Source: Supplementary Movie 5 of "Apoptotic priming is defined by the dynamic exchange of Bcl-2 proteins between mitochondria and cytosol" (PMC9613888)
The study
The authors use live imaging to follow how anti-apoptotic Bcl-2 family proteins move between mitochondria and cytosol, and test whether BH3-only proteins (pro-apoptotic binding partners) affect this movement.

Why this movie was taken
It belongs to a set in which Bcl-XL is filmed with different BH3-only proteins; here the partner is BimEL (labelled Bim). The cells are Bax/Bak double-knockout mouse embryonic fibroblasts, transiently transfected. Green is photoactivatable GFP fused to Bcl-XL, which becomes fluorescent where a region of the cell is hit by a 10 ms pulse of 405 nm laser light. Red is two things: H2B-mRFP, a nuclear marker of transfected cells, and mCherry-BimEL, which the authors recognise by its mitochondrial localisation. Single merged panel, spinning-disc confocal, 63x objective. The paper gives one image every 5 s; the file has 25 frames, with no printed clock or scale bar. The first frame appears to precede photoactivation.

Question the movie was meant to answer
After photoactivation, what happens over time to the green Bcl-XL signal inside and outside the activated region when BimEL is present?

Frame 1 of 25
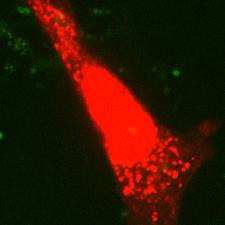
This fibroblast carries two interacting proteins that set the threshold for apoptosis. Bcl-XL is held in the mitochondrial outer membrane by a C-terminal tail, but other work shows that it can also leave for the cytosol and return. BimEL also associates with the outer membrane, and its BH3 helix docks in the groove of Bcl-XL. Normally this contest decides whether Bax and Bak permeabilise the membrane and release cytochrome c. Here both are missing, so the cell can tolerate a killer protein while Bcl-XL's movement is followed.

A local 405 nm pulse will mark one pool of Bcl-XL. Any freely diffusing molecules should spread through the cell within seconds, while membrane-bound ones should stay put unless they detach and rebind elsewhere, or their mitochondria move. BimEL could tether Bcl-XL, release it or leave it unaffected.

At present the cell shows no clear pool of activated Bcl-XL, as expected before the pulse; the faint spots outside it are probably autofluorescence. H2B-mRFP fills the large nucleus. mCherry-BimEL decorates mitochondria packed into the narrow extension and clustered at the opposite pole, mostly as short, rounded bodies, suggesting a fragmented network. A weak haze beyond them may be cytosolic BimEL or out-of-focus light.

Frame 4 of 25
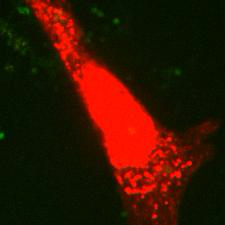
Bcl-XL still shows no clear activated pool about 15 s on (at the stated 5 s interval), so these frames serve as a baseline and say nothing yet about its exchange. mCherry-BimEL stays concentrated on mitochondria, with no visible shift into the cytosol.

The mitochondria themselves are moving. Below the nucleus, short bodies shuffle from frame to frame, and several come to lie end to end along the outer edge of the cluster. This could be fusion, but simple alignment looks the same at this resolution. Motors on microtubules and jostling by the cytoskeleton probably drive these short shifts. They matter for the test, because a moving mitochondrion can carry bound Bcl-XL a short way without any molecule detaching.

Outside the cell, two adjoining green spots separate and one travels away. They are therefore probably motile autofluorescent vesicles, such as lysosomes, in neighbouring untransfected cells, which supports the earlier reading that they are not activated Bcl-XL.

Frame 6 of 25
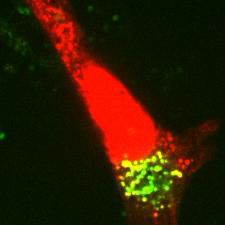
Between frames 5 and 6 the 405 nm pulse has marked one pool of Bcl-XL, and that pool lies almost entirely on mitochondria. It lights up the short bodies and chains below the nucleus that carried mCherry-BimEL, so the two proteins share these membranes, though sharing an organelle does not prove that they are bound. Mitochondria beside the nucleus, just outside the patch, and those in the long extension still show BimEL without obvious activated Bcl-XL. Over these first few seconds, then, most of the marked pool has stayed on its membranes. A faint haze, only a few percent as bright as the marked mitochondria, also appears in the cytosol just outside the patch; it could be a small mobile fraction that has already spread, or out-of-focus light.

In the patch's centre, Bcl-XL dominates and mCherry-BimEL drops by more than a third, while the rim shows both. The laser probably bleached mCherry there; the dimming should not be read as BimEL leaving. This frame is the starting point for measuring loss inside the patch and gain outside.

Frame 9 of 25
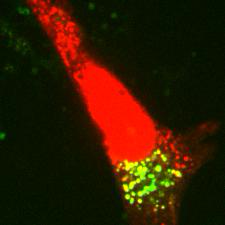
Activated Bcl-XL is staying on its mitochondria: over about 15 s the marked bodies remain bright, with about 94% of their starting signal still in the patch, and BimEL-bearing mitochondria right beside them, next to the nucleus, gain no obvious Bcl-XL. A detached molecule could cross that short gap almost at once, so the sharp boundary argues against rapid release and rebinding on neighbours. This is unusual for Bcl-XL. In the companion cell with Bcl-XL alone, mitochondria well outside the patch are already labelled at this stage, and in Bax/Bak-deficient fibroblasts other work found that about half of Bcl-XL exchanges with a half-time near 20 s (PMC3594749). BimEL is therefore a good candidate for the tether, although this cell alone cannot show it. Weak gain on the BimEL-rich mitochondria of the extension would also be hard to see.

The mitochondria supply most of the change. A diagonal chain loosens into separate bodies, as expected if at least some of its members were only touching, and others shift along the cell edge, carrying Bcl-XL with them.

In the patch's centre, mCherry-BimEL remains weak. If it was bleached there, BimEL from elsewhere has not visibly replaced it, so it too may exchange slowly.

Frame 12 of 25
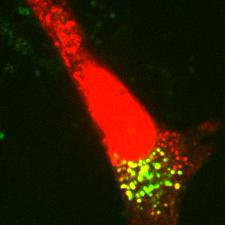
About 30 s after the pulse, the mitochondria still hold nearly all the visible activated Bcl-XL, and their movements now provide a sharper test of exchange. At the side of the patch facing the unmarked group, a tight cluster of marked bodies comes apart. One BimEL-rich body moves away from the nucleus, while two with more Bcl-XL come to lie almost against BimEL-bearing mitochondria outside the patch. Those neighbours still gain no obvious Bcl-XL, so closeness alone does not let it spread, and their outer membranes have probably not fused.

Bodies that can be followed also largely keep their own balance of Bcl-XL and BimEL, which suggests that neither protein is rapidly evening out between mitochondria. In the patch's centre, the branched mass loses a side arm and its remaining chain becomes more beaded, again favouring contact over a continuous tubule, though fission could look similar.

The extension's mitochondria show no clear gain. Only about 15% of the marked signal now lies outside the patch, against about half at the same stage in the companion cell with Bcl-XL alone. That contrast points to BimEL as the likely cause of the retention, with the limit that it compares one cell with one cell.

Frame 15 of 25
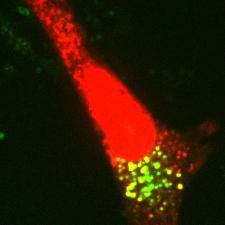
Activated Bcl-XL remains on its mitochondria about 45 s after the pulse, and contact with unmarked mitochondria still does not pass it on. The two marked bodies nearest the unmarked group draw together and then part. A BimEL-bearing neighbour lies almost against one of them for much of this interval, yet gains no obvious Bcl-XL, which extends the case against fast hopping and fusion of their outer membranes.

Elsewhere the marked mitochondria rearrange. Those along the cell edge gather into a curved cluster. In the central chain, a large end body held through frame 14 gives way to several small beads by frame 15. That is probably separation of touching bodies or fission, though a change in depth could contribute.

Some BimEL-rich bodies at the rim now look relatively richer in Bcl-XL. Several unmarked mitochondria also look dimmer in mCherry, so bleaching or focus is likelier than Bcl-XL arriving. The extension shows no clear gain.

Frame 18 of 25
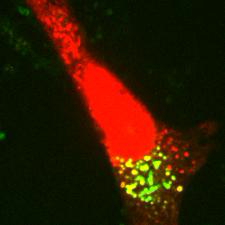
About 60 s after the pulse, activated Bcl-XL is still held on the marked mitochondria, with no clear rise in the cytosol between them, on the unmarked group beside the nucleus or in the extension. A BimEL-rich mitochondrion settles directly against a marked one at the patch edge from frame 16 onward. It looks slightly more orange in frame 17 but is mostly BimEL again in frame 18, so that tint was probably overlap, and contact still produces no lasting transfer.

The marked mitochondria keep changing shape. A row of small beads beside the central mass gives way to one elongated, then bent, body, while the mass resolves into two rods. Fusion, alignment and tilting into the focal plane could all do this, so the beading noted earlier is weaker evidence for fission than it seemed.

A BimEL-rich body with some Bcl-XL also appears at the cell edge in frame 16; it more likely moved into view than recruited Bcl-XL.

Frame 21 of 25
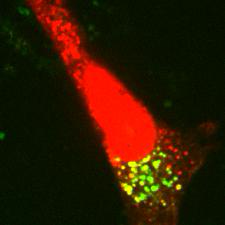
Activated Bcl-XL remains on its mitochondria about 75 s after the pulse, while the unmarked group beside the nucleus and the extension still show mainly BimEL. An isolated body at the patch edge is informative: it touches no obvious neighbour, yet keeps both proteins in much the same balance throughout. Rapid exchange through the cytosol should have diluted its Bcl-XL, so the pool appears stably held. The patch as a whole has dimmed by about a fifth since the pulse, but the marked signal in the whole field has fallen by about an eighth too, so bleaching or focus accounts for much of this and any true loss is slow.

The two central rods do not last. One becomes a compact bead within about 5 s, and the other gives way to two rounded bodies by frame 20. Fission could explain the second change, but rotation or separation of touching bodies could explain both, so the rods are poor evidence for fusion.

A BimEL-rich body with some Bcl-XL appears among the marked ones in frame 21, probably from another depth. The BimEL-rich neighbour at the patch edge looks more mixed only where a marked body abuts it, again suggesting overlap.

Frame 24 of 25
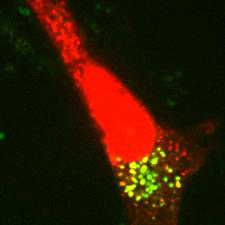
Activated Bcl-XL is still held on its mitochondria about 90 s after the pulse, while those beside the nucleus and in the extension show no clear gain. The isolated body at the patch edge now has a Bcl-XL-richer partner, which comes to lie against it by frame 24, yet the two still differ in their balance of proteins. Along the cell edge, a BimEL-rich body draws clear of a marked cluster and emerges still BimEL-rich, so close association has not mixed their membranes.

That marked cluster stays in one piece through frame 23 and parts into two bodies in frame 24, while a Bcl-XL-rich body on the opposite side of the patch has already given way to two by frame 23. Each part carries its own Bcl-XL.

One pair is less clear: the BimEL-rich mitochondrion long pressed against a marked one looks more mixed in frames 23 and 24. A small marked bead lies between the two, and the BimEL-rich body itself is fading, so overlap probably explains the blend, although limited local transfer cannot be excluded. The BimEL-rich body that appeared in frame 21 fades at once, supporting a passing depth change.

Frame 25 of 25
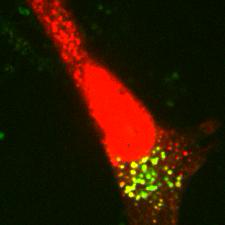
By the end, about 95 s after the pulse, the marked mitochondria still hold most of the visible activated Bcl-XL: the patch keeps about 73% of its starting signal, and part of the shortfall is bleaching or focus, since the whole field's marked signal has dropped by about 18%. The unmarked group beside the nucleus and the extension's mitochondria remain dominated by BimEL, so the movie shows retention with little exchange.

Two local contacts look different. At the patch edge, a small mixed body now stands slightly apart from its marked neighbour. It may be the marked bead that lay between the touching pair, left visible as the BimEL-rich mitochondrion fades from view, so it is not good evidence that Bcl-XL passed through the contact. The pair at the outer patch edge also looks dimmer and more alike, probably through focus, though mixing cannot be excluded.

Near the patch's centre, clustered beads give way to one elongated body, by fusion, alignment or tilting.

BimEL clearly does not drive rapid, wholesale release of Bcl-XL. It probably does the opposite: at the same stage the companion cell with Bcl-XL alone keeps only about 45% of its signal in the patch, and its other mitochondria have become labelled.

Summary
Bcl-XL guards the mitochondrial outer membrane but also cycles through the cytosol: in Bax/Bak-deficient fibroblasts about half of it exchanges with a half-time near 20 s (PMC3594749). BimEL inserts its BH3 helix into Bcl-XL's groove and associates with the same membrane. Without Bax and Bak to permeabilise that membrane, this fibroblast can carry BimEL while Bcl-XL is followed.

Through frame 5 (0–20 s at the stated interval), BimEL decorates short, fragmented mitochondria and no activated Bcl-XL pool is clear. By frame 6 (25 s), the pulse has marked Bcl-XL on mitochondria below the nucleus, while mCherry-BimEL there dims, probably by bleaching. A faint cytosolic haze appears with the pulse and levels off within about 30 s. From then to frame 25 (120 s, about 95 s after the pulse), most marked Bcl-XL stays on these mitochondria. They shuffle, touch, part and change shape, carrying their Bcl-XL with them, while those beside the nucleus and in the long extension remain dominated by BimEL.

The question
With BimEL present, activated Bcl-XL largely stays inside the activated region, bound to mitochondria, with little gain outside it. At frame 25 the region keeps about 73% of its frame 6 signal, and the share of marked signal outside has risen only from about 8% to 18%, mostly close to the patch, where mitochondrial movement and haze contribute. The whole field's marked signal falls by about 18%, so much of the dimming inside is bleaching or focus.

The companion movies make this meaningful. At the same frame, the cell with Bcl-XL alone keeps about 45% in its region and the Noxa cell about 54%, with more than half of the marked signal outside and distant mitochondria visibly labelled. The tBid, Bad and Puma cells retain Bcl-XL as this one does. BimEL therefore probably holds Bcl-XL on mitochondria. The limits are one cell per condition, merged display values that clip in the brightest mitochondria, and strong BimEL and H2B signals that would hide weak gain in the extension and over the nucleus.

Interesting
1. Retention follows the choice of BH3-only partner: Noxa, which mainly inhibits Mcl-1, lets Bcl-XL spread, while Bad, which inhibits Bcl-2 and Bcl-XL (PMC6980855), holds it. This favours direct binding over a general effect of mitochondrial protein. BimEL can also grip Bcl-XL through a second site near its C-terminus (PMC6414199). Confidence is moderate to high. Test with BimEL lacking a working BH3 helix or the C-terminal sequence, over many cells.

2. BimEL itself may exchange slowly: mCherry-BimEL remains weak in the patch's centre through frame 25. A stably bound BimEL could anchor Bcl-XL. Confidence is low to moderate, because bleaching is inferred and mitochondria beside the nucleus also dim, which blurs the recovery expected. Test by bleaching mCherry-BimEL alone, with and without Bcl-XL.

3. Mitochondria here are short and rounded from frame 1 and mostly keep distinct Bcl-XL/BimEL balances despite contact, suggesting little outer-membrane fusion. Soluble Bax can stimulate fusion (PMC7136618), but loss of Bax and Bak is unlikely to be the whole cause if the Noxa cell comes from the same line, because its mitochondria are long tubules. BimEL, its expression level or cell health could contribute. Confidence is low to moderate. Test with photoactivatable matrix and outer-membrane markers across BimEL doses, and after restoring Bax.

